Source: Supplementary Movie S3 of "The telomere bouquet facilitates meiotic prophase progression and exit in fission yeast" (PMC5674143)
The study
The authors film single living Schizosaccharomyces pombe zygotes going through meiosis. They ask what the telomere bouquet, the clustering of telomeres at the nuclear membrane near the spindle pole body (SPB), does during meiotic prophase. They tag the bouquet protein Bqt1 with an auxin-inducible degron (AID), so that adding auxin destroys it.

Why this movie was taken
It is the no-auxin control for the movies with auxin. The cells are rdh54Δ (a meiotic recombination mutant) and carry Bqt1-AID and SCF-TIR1. Merged channels: chromosomes (histone Hht1-mCherry, red), microtubules (GFP-Atb2 tubulin, green) and the SPB (Sid4-Cerulean, blue); display colours are inferred from the fluorophores. Each deconvolved image integrates a 3.6 µm z sweep, taken at 28 °C, one every 5 min. The printed clock (h:min:s) runs from about 0 to 4 h 20 min from the start of filming. Scale bar 5 µm. Part of another cell is visible at upper right.

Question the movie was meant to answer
How do the chromosomes, microtubules and SPB behave over time when auxin is not added?

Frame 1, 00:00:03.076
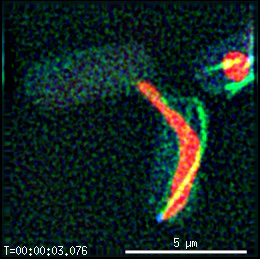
This zygote is in meiotic prophase, at the horsetail stage: its fused nucleus is drawn out into a bent ribbon about 6 µm long, with the SPB (Sid4) at one extreme tip. In fission yeast, Bqt1 and Bqt2 connect telomeres to the SUN-KASH bridge across the nuclear envelope beneath the SPB, forming the bouquet. Cytoplasmic dynein pulls on SPB-anchored microtubules and sweeps the nucleus back and forth, which helps homologues align. The bouquet then disperses, and SPBs separate to form the poles of one meiosis I spindle and later of two meiosis II spindles. In other work, releasing centromeres from the SPB without telomere clustering impaired those spindles (PMC5017736), so the experiment asks what the bouquet provides during prophase. Without auxin, Bqt1-AID should persist, and rdh54Δ compromises recombination in the background.

The chromatin (Hht1) tapers toward the SPB, as expected if telomeres gather there, although neither telomeres nor Bqt1 is labelled. A microtubule bundle runs from the SPB back along the nucleus and curves away beyond its midpoint, probably giving dynein a track for pulling the SPB toward the opposite end. A single image cannot show the direction of travel. No spindle is present. The neighbouring cell, with its compact round nucleus and separate microtubule bundles, is not in horsetail movement.

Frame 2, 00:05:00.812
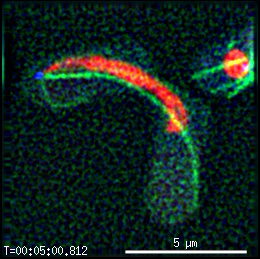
The zygote is still in horsetail movement: its SPB has crossed from one cell arm to the other, and the nucleus has reversed polarity behind it. The SPB shifted about 7.7 µm in a straight line, farther along the bent cell, so it averaged at least about 1.5 µm/min. Five-minute sampling cannot show whether it made one pass or several. The chromatin still narrows to a point at the SPB, which suggests that the chromosomes remain tethered there under load, as expected if Bqt1-AID is intact. Its rear end lags as a small separate lobe, perhaps chromosome arms dragging behind.

One long microtubule bundle now runs from the SPB past the rear of the nucleus into the arm the SPB left, probably the next track for cortical dynein to pull on. A fainter microtubule curls around the near cell end, perhaps a remnant of the leading set. This supports the earlier idea about pulling direction. No spindle has formed, and the neighbour's nucleus stays round.

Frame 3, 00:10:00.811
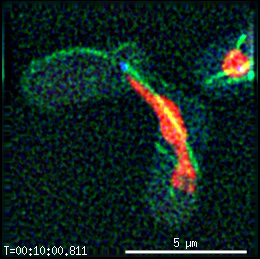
The horsetail nucleus is still oscillating: its SPB has moved about 3.6 µm back to the bend of the zygote, while its rear now lies about 2.6 µm deeper in the other arm. The SPB still heads the tapered end and points toward the arm it occupied five minutes ago. A nucleus simply being towed away from that arm should trail chromatin behind the SPB there, but none remains. The SPB therefore probably went into the far arm and is now returning, with at least one reversal missed between frames; a push back from the cell end is a less likely alternative.

A microtubule bundle still runs back from the SPB along the nucleus. Another lines the empty arm ahead, probably offering dynein a track there, although its link to the SPB is not resolved. The chromatin has become uneven, with a thick middle, a narrow neck and a rear lobe, perhaps because the inner parts of chromosomes whose ends are held at the SPB lag under drag. The persistent taper still fits an intact bouquet. No spindle has formed.

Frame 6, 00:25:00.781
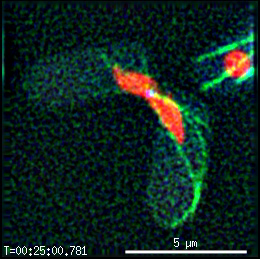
The zygote is still in horsetail movement. After 10 min its SPB reversed course, passing alongside the middle of the nucleus at 15 min and leading a drawn-out chromatin tail about 5 µm into the other arm by 20 min. By 25 min it had come back about 3.7 µm and sat mid-nucleus again, with chromatin on both sides.

A central SPB could mean that the bouquet has let go, but at 20 min the chromatin tapered to the SPB soon after a similar configuration. More likely this is a turn: the SPB changes direction first, and trailing chromosome arms take time to swing round behind it. The pinched chromatin at the SPB fits continued tethering. The taper therefore depends on the phase of movement as well as on attachment.

Microtubules now run from the SPB region into the arm it just left, merging along the cortex to the cell end. They may be trailing behind or already pulling it back; the next direction is unresolved. No spindle has formed.

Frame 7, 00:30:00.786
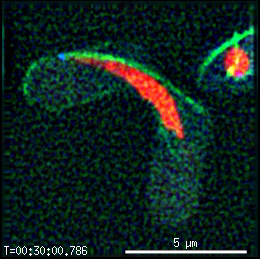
The SPB has led the horsetail nucleus into the arm opposite the microtubules seen at 25 min, which supports the reading that the central SPB then was a turn and not bouquet release. The SPB shifted about 4 µm, while the rear of the chromatin barely moved, so the nucleus was stretched into one continuous taper about 6 µm long and the earlier pinch disappeared. The chromatin closest to the SPB is drawn to a faint thread, probably little more than chromosome ends under tension, as expected if Bqt1-AID still holds telomeres there.

The cortical bundle in the arm left behind is gone. It was probably trailing and has since shrunk, although a missed reversal cannot be excluded. A long bundle now trails from the SPB along the outer curve of the nucleus, while a fainter microtubule curls around the cell end ahead, perhaps where dynein is pulling. No spindle has formed.

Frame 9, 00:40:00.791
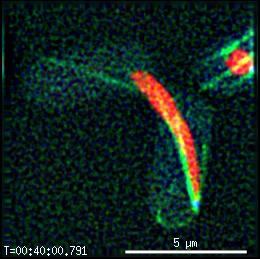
The horsetail nucleus has completed another reversal: its SPB swept from one arm, through the bend at 35 min, to near the end of the other arm, about 8 µm away in a straight line. It covered about 5 µm in each five-minute step, though reversals may have been missed.

The chromatin was gathered into a blunt mass about 3 µm long at the bend, with only a small knob near the SPB, then was drawn out again to about 5.5 µm, tapering to the SPB. The gap between Sid4 and that knob could be movement between channel exposures. The restored taper argues against detachment and fits continued Bqt1-AID tethering, with chromosome arms lagging under drag.

At 35 min a microtubule lined the outer cortex of the arm the SPB then entered, making it a plausible dynein track. A microtubule again curls around the end ahead of the SPB, as at 30 min in the opposite arm, supporting a leading set that follows the cortex. A thick bundle trails along the nucleus. No spindle has formed.

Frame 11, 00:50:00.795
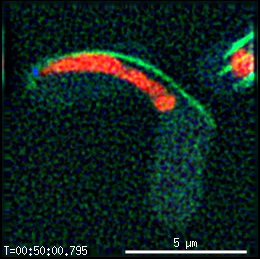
The horsetail nucleus has turned again and been pulled right across the zygote, now led by its SPB near the opposite cell end. The turn came first: by 45 min the SPB had backed only about 1.5 µm from its earlier position, then shifted nearly 8 µm in a straight line over the next five minutes, at least 1.6 µm/min.

During the turn, the chromatin shortened to a thick, blunt mass at the SPB, while a microtubule bundle extended from the SPB along the outer cortex toward the arm it would enter. As at 35 min, this fits dynein pulling along a leading cortical track, although dynein is unlabelled. The chromatin then lengthened to about 5.5 µm, thinning to a faint thread at the SPB, as expected if Bqt1-AID still tethers telomeres.

A round rear lobe on a thin neck resembles those at 5 and 10 min, so it is probably arms lagging under drag rather than lasting damage. The long bundle now trails; no spindle has formed.

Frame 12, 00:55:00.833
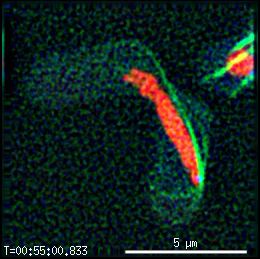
The horsetail nucleus has reversed again: its SPB now leads into the arm it faced away from at 50 min, after a shift of about 8 µm, at least 1.6 µm/min. The trailing bundle at 50 min already reached into this arm, so it may have become dynein's pulling track. Now a tapering bundle trails along the outer side of the nucleus, and only a short, faint microtubule extends past the SPB toward the nearby cell end, perhaps because the leading set has shortened as the SPB advanced.

The chromatin remains about 5.5 µm long and narrows to the Sid4 signal, fitting continued Bqt1-AID tethering. The rounded rear lobe is gone, supporting a transient effect of drag, and the rear is now frayed into two prongs. With both chromosome ends gathered at the SPB, these trailing prongs are probably inner chromosome regions, perhaps separate loops. No spindle has formed in the zygote.

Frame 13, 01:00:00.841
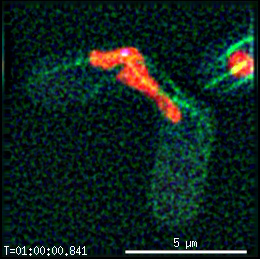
The horsetail nucleus is probably caught in another turn: its SPB has moved about 6 µm back to the bend (at least 1.2 µm/min) and now lies at the outer edge of the nucleus, with chromatin on both sides. A lobe reaches about 1.4 µm ahead, past where the rear of the chromatin lay at 55 min. The SPB may therefore have pulled chromatin into that arm and already started back, with a reversal missed, although a single pass that pushed the lobe ahead remains possible.

Microtubules extend both ways. One bundle crosses the nucleus from near the SPB, then fades and frays along the outer cortex of the arm it left; a fainter one runs from the lobe toward the opposite cell end. Pulling could come from either side.

The chromatin no longer tapers to the SPB. Bouquet release would look similar, but tapers returned after the similar configurations at 10 and 25 min, so tethering remains likelier; a renewed taper would support it. The SPB is still one spot, with no spindle in the zygote.

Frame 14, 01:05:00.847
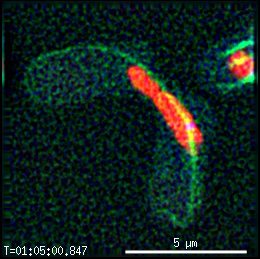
The SPB has turned back into the arm it led into at 55 min, moving about 4.1 µm from the bend, at least 0.8 µm/min. This supports a turn at 60 min, and the bundle then fraying along this arm's outer cortex was probably its pulling track. A thin bundle now runs from the SPB through the leading chromatin to the cell end and curls there, as in earlier sweeps, so dynein is probably pulling along it. A second bundle trails over the nucleus and along the other arm's outer cortex.

The taper has not returned: about 1.2 µm of chromatin still lies ahead of the SPB, split into two prongs around the bundle. About 3.6 µm lay on that side at 60 min, so the SPB may be overtaking its old tail. It could also have gone farther and already be returning. Either fits continued tethering, but partial bouquet release is not excluded. The SPB remains one spot within the microtubule array, and no spindle has formed in the zygote.

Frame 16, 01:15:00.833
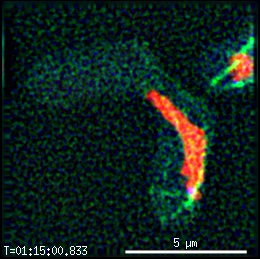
The horsetail nucleus has regained its polarity and is being drawn deeper into the arm ahead. At 70 min the SPB was within about 0.3 µm of its previous position, yet the forked chromatin ahead had cleared, the main mass had shifted toward the other arm, and a taper again led to Sid4. This suggests an excursion into that arm and back between frames, favouring the 65 min alternative that the SPB was already returning. The renewed taper supports continued tethering and argues against extensive bouquet release.

By 75 min the SPB had advanced about 2.7 µm, and the rear followed by a similar distance. The leading microtubules, which at 70 min lined the outer cortex and curled around the cell end, now reach only about 1 µm past the SPB and splay, consistent with shortening as dynein pulls. A thinner bundle trails along the nucleus.

A small chromatin knob persists beside the SPB, possibly a chromosome-end region held separately. The SPB remains one spot, with no spindle in the zygote.

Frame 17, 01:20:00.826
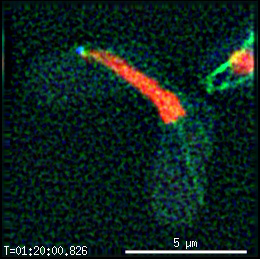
The horsetail nucleus has reversed again: its SPB now leads into the opposite arm, about 7.4 µm in a straight line from its 75 min position, at least 1.5 µm/min. It lies beyond where the chromatin's rear was, so the whole nucleus has swung round behind it. The thin bundle that trailed along the nucleus at 75 min may have become dynein's pulling track, though the reversal itself fell between frames.

The chromatin forms one smooth taper about 4.5 µm long, dimming to a thread near Sid4 and ending in a broad, blunt rear. The knob beside the SPB is gone, so it was probably a passing configuration and not a lasting detachment. This again fits continued Bqt1-AID tethering.

Tubulin is sparse: a short stub lies at the SPB, and a faint, broken line trails into the arm left behind. The neighbour's bundles remain bright, so overall signal loss is unlikely. The array may have shortened or thinned, either temporarily or as the horsetail stage nears its end; one frame cannot decide. No spindle has formed.

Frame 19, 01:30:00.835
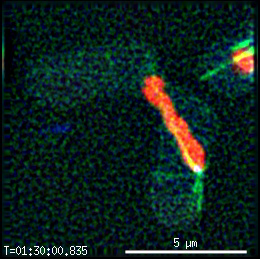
The horsetail nucleus has turned round once more, its SPB now leading into the arm it faced away from at 80 min. The SPB moved about 3.4 µm by 85 min and 3.8 µm by 90 min, at least 0.7 µm/min. At 85 min it lay mid-nucleus while the old chromatin tail stayed nearly in place, the same SPB-first turn as before, so that arrangement again did not mark bouquet release.

Tubulin has recovered: a bundle runs about 1.7 µm ahead of the SPB, probably giving dynein a track, and another trails along one side of the nucleus. The sparse array at 80 min was therefore temporary, not the end of movement. The trailing bundle is unlikely to be a spindle, because only one Sid4 spot is visible.

The chromatin reaches the SPB but bulges just behind it. The bulge is probably old tail that the SPB is still overtaking, though slight loosening near the SPB cannot be excluded. A lagging lobe remains at the rear.

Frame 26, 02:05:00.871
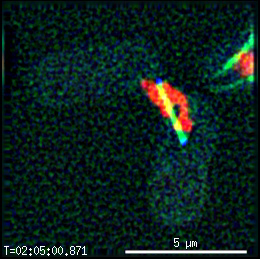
The zygote has ended horsetail movement and built a bipolar meiosis I spindle. The SPB first slowed, shifting only about 0.3 µm between 95 and 100 min and about 1 µm over the next ten, as the leading bundle faded to a faint remnant. Chromatin then shortened, broadened around the SPB and sent out side prongs by 110 min. Unlike earlier turns, no taper returned, so the bouquet has probably dispersed, although telomeres are unlabelled.

By 115 min, tubulin had condensed into a bar about 0.6 µm long at an elongated Sid4 signal, probably the newly separating SPBs. The zygote's cytoplasmic microtubules were gone while the neighbour's persisted, suggesting a local switch to spindle assembly. Two SPBs were about 1.7 µm apart at 120 min and 2.7 µm at 125 min, about 0.2 µm/min, joined by one straight bundle. Thus this control cell forms two spindle poles normally.

Chromatin still lies in loose strands along the spindle, leaving one pole clear. It has not split into two masses, so the stage is probably prometaphase to metaphase.

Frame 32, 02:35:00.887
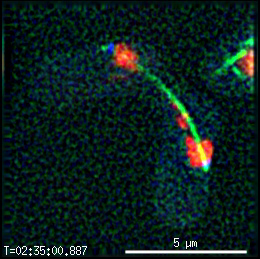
The zygote has passed through metaphase I and is now in late anaphase I. The spindle first held a near-steady length, from 2.7 to 3.2 µm between 125 and 140 min, while the chromatin shifted from one pole to the middle and left both poles clear by 135 min. Opposing forces were probably balanced as kinetochores attached.

By 145 min chromatin had spread to both poles, so anaphase had probably begun. By 150 min two unequal masses were separating on a 5.0 µm spindle. The SPBs are now 6.1 µm apart in a straight line, and the thinner central bundle, probably antiparallel microtubules sliding apart, bows around the zygote's bend. Pushing within a confined space could cause this. A short microtubule beyond one SPB is probably astral.

Segregation is uneven: chromatin fragments lag along the spindle about 1.5 µm from one mass. Faulty recombination in rdh54Δ may leave homologues poorly linked or chromatids wrongly attached or entangled, and histone alone cannot distinguish these. The spindle itself stays bipolar and elongates, so these laggards do not reflect spindle failure.

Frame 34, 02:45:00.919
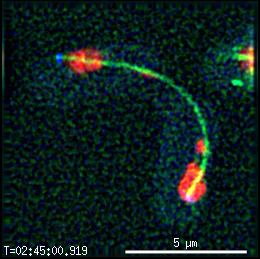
The zygote is elongating its meiosis I spindle through anaphase B, carrying the two chromosome sets into opposite arms. Along its curve, the spindle grew from about 6.3 µm to 8.3 and then 10.1 µm, roughly 0.4 µm/min. The SPBs are only 7.8 µm apart in a straight line because the increasingly bowed bundle follows the cell's bend. This supports pushing within a confined space. Other work attributes such elongation largely to kinesin-driven sliding of antiparallel microtubules, with growth at their plus ends (PMC8205488).

The lagging chromatin is still moving and is not yet cleared. Three pieces were visible at 160 min; now one remains about 1 µm behind the mass nearer the cell's lower end, while a thin piece lies nearer the opposite mass, having probably moved about 2 µm that way. The third has probably joined the first mass, though it could have merged with the piece that remains beside it. At least some of these chromosomes or chromatids therefore seem delayed, not stuck. Whether the remaining pieces reach a pole is open, and histone alone cannot show whether it would be the correct one. Both SPBs still lead their chromatin, so the poles remain intact.

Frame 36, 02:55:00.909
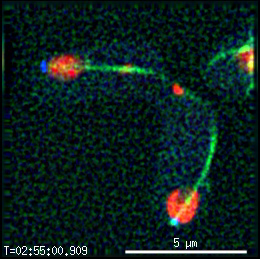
The meiosis I spindle is nearing the end of anaphase B, and its midzone has thinned. Along its curve it lengthened from about 10.1 to 11.3 and then 12.1 µm, so elongation slowed to about 0.2 µm/min. Tubulin between the two bright polar halves is now only a faint, patchy strand around the bend. The spindle is still lengthening, so the halves are probably still coupled by a few antiparallel microtubules. In mitotic fission yeast, the spindle also loses microtubules during anaphase B but keeps its midzone (PMC9018073). Part of the bowed bundle could lie outside the z sweep.

One laggard has left the neighbourhood of the lower mass: it moved about 0.6 µm by 170 min and a further 2.1 µm by 175 min, reaching mid-spindle. Because it advanced toward the opposite pole, it was probably pulled or carried by microtubules. It may be a chromosome released late and heading for its own pole, or one that is wrongly attached; histone cannot tell these apart. The other laggard remains about 1.8 µm behind the upper mass.

Both main masses have become rounder, probably daughter nuclei forming. Each pole still shows one Sid4 spot, so SPB separation for meiosis II is not yet resolved.

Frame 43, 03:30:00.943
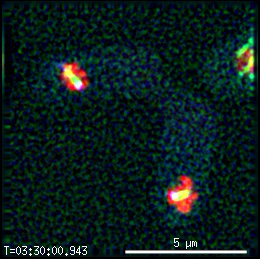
The zygote has exited meiosis I and built a meiosis II spindle in each daughter nucleus. At 180 min a faint but continuous bundle still spanned the bend, about 12.1 µm along its curve as at 175 min, so elongation had stopped. No isolated laggard remained, only a chromatin streak behind the upper mass. The mid-spindle piece was therefore probably recovered there, although that required about 4 µm of travel in five minutes and a move out of the z sweep is not excluded.

By 185 min the upper half of the meiosis I bundle had gone while the lower persisted, and the upper nucleus already had two Sid4 spots about 0.6 µm apart, so its SPBs had duplicated and separated. Its spindle reached about 1.4 µm at 190 min, then 1.0–1.3 µm in projection. The lower nucleus followed by 190 min; its bar, now about 0.7–0.9 µm, shows one clear Sid4 end, perhaps because it is tilted.

Chromatin lobes surround both spindles without dividing, suggesting prometaphase to metaphase II while kinetochores attach.

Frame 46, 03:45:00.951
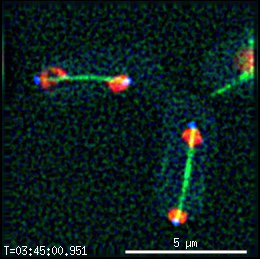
Both daughter nuclei have entered anaphase II almost together, separating their chromatin into four masses. At 215 min the spindles were still short bars, about 1.3 and 0.9 µm in projection, with undivided chromatin. By 220 min both had divided their chromatin and reached about 2.3–2.4 µm. They now measure about 3.7 and 4.0 µm, having elongated at roughly 0.3 µm/min in the last step. The near-synchrony probably reflects a shared cytoplasmic signal, such as APC/C activation.

The second Sid4 spot of the lower spindle is now clear, so that spindle is bipolar and was probably just tilted before. Both spindles swung into line with their cell arms as they lengthened, probably guided by confinement, which spaces the four nuclei.

No isolated laggards lie on either midzone, unlike in meiosis I. The lower pair looks compact and similar in size, but the upper pair's outer mass is looser, with an arc extending toward the midzone, perhaps trailing chromosome arms. Histone alone cannot show whether each set is complete, so meiosis I errors may persist.

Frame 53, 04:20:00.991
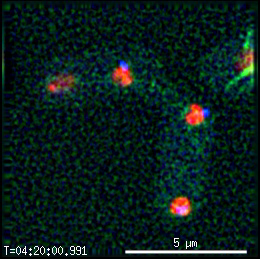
The zygote has finished meiosis II and disassembled both spindles, leaving four separate nuclei, as expected before spore formation. Anaphase B had largely ended by 230–235 min, with SPBs about 4–5 µm apart. Tubulin then thinned and broke up, leaving a faint upper bundle at 240 min, and is now near background. The neighbour's bundles persist, so bleaching alone cannot explain the loss. Faint microtubules along the lower arm's outer cortex at 250 min were probably transient cytoplasmic ones.

The trailing chromatin of the upper outer mass shortened to a knob and joined its nucleus by 240 min, supporting delayed arms, not a stranded chromosome. Between 250 and 255 min that nucleus dimmed and its Sid4 spot vanished, probably by leaving the z sweep, though deterioration is possible.

The SPBs of both inner nuclei have swung sideways, probably freed from spindle force. In other work, modified SPBs initiate forespore membranes, which are unlabelled here. This control thus completed two bipolar divisions, but four nuclei do not prove balanced chromosome sets.

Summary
Fission yeast reuse the SPB, first as the leader of nuclear movement and then as a spindle pole. From 0 to about 90 min this zygote's single SPB towed its fused nucleus repeatedly between the two cell arms, up to about 8 µm per 5 min. Chromatin usually tapered to the SPB (0, 40 min), as expected if the bouquet tethers telomeres there. Microtubules ahead of the SPB probably gave dynein its track. Movement slowed from 95 min, and chromatin broadened around the SPB by 110 min, probably as the bouquet dispersed.

Cytoplasmic microtubules then gave way to a spindle bar at 115 min, with two SPBs clear by 120 min. The spindle held near 3 µm until 140 min, then elongated through anaphase I to about 12.1 µm at 175 min, with lagging chromatin, and still spanned the zygote as a thin bundle at 180 min. SPBs had separated again in one daughter by 185 min. Two bipolar meiosis II spindles had divided their chromatin by 220 min and were gone by 260 min, leaving four nuclei.

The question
Without auxin, the SPB led sustained horsetail movement, then two SPBs formed a bipolar meiosis I spindle, and each daughter nucleus formed a bipolar meiosis II spindle. The movie answers this clearly for one cell: 0–90 min shows movement, 115–180 min meiosis I, and 185–235 min meiosis II, with four nuclei at 260 min. Chromosome behaviour is only partly answered, because chromatin lagged in anaphase I (155–175 min) and histone cannot show whether the sets are balanced. An intact bouquet is inferred from the taper, since Bqt1 and telomeres are unlabelled. What the bouquet does in prophase cannot be judged without the auxin movies and more cells.

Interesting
1. Anaphase I laggards were mobile: one piece moved about 2.6 µm toward the opposite pole by 175 min, and none remained isolated at 180 min. Late-released, incorrectly attached or entangled chromosomes may be resolved late, perhaps with missegregation. The movement is fairly certain; its cause and the piece's final destination are not. Tagging one centromere and comparing rdh54⁺ cells would test this.

2. The daughter nuclei separated their SPBs at different times (upper by 185 min, lower probably by 190 min), yet both had divided chromatin at 220 min. A shared cytoplasmic APC/C signal may synchronise anaphase II. Confidence is moderate, since tilt could hide the lower SPB and sampling is 5 min. Faster imaging of securin in many zygotes would test it.

3. Turns were SPB-first: chromatin stayed on both sides of the SPB (25, 60, 85 min) before a taper usually returned. In other work, too, the horsetail nucleus is compact when the SPB returns past the bulk of the chromosomes and extended when it reaches the cell tip (PMC4831013). Turning may briefly relax tension on the telomere tethers, so a lost taper alone need not mean bouquet release. Confidence is moderate to high for the pattern, low for tension. Imaging telomeres (Taz1) with the SPB every few seconds would separate slack from detachment.

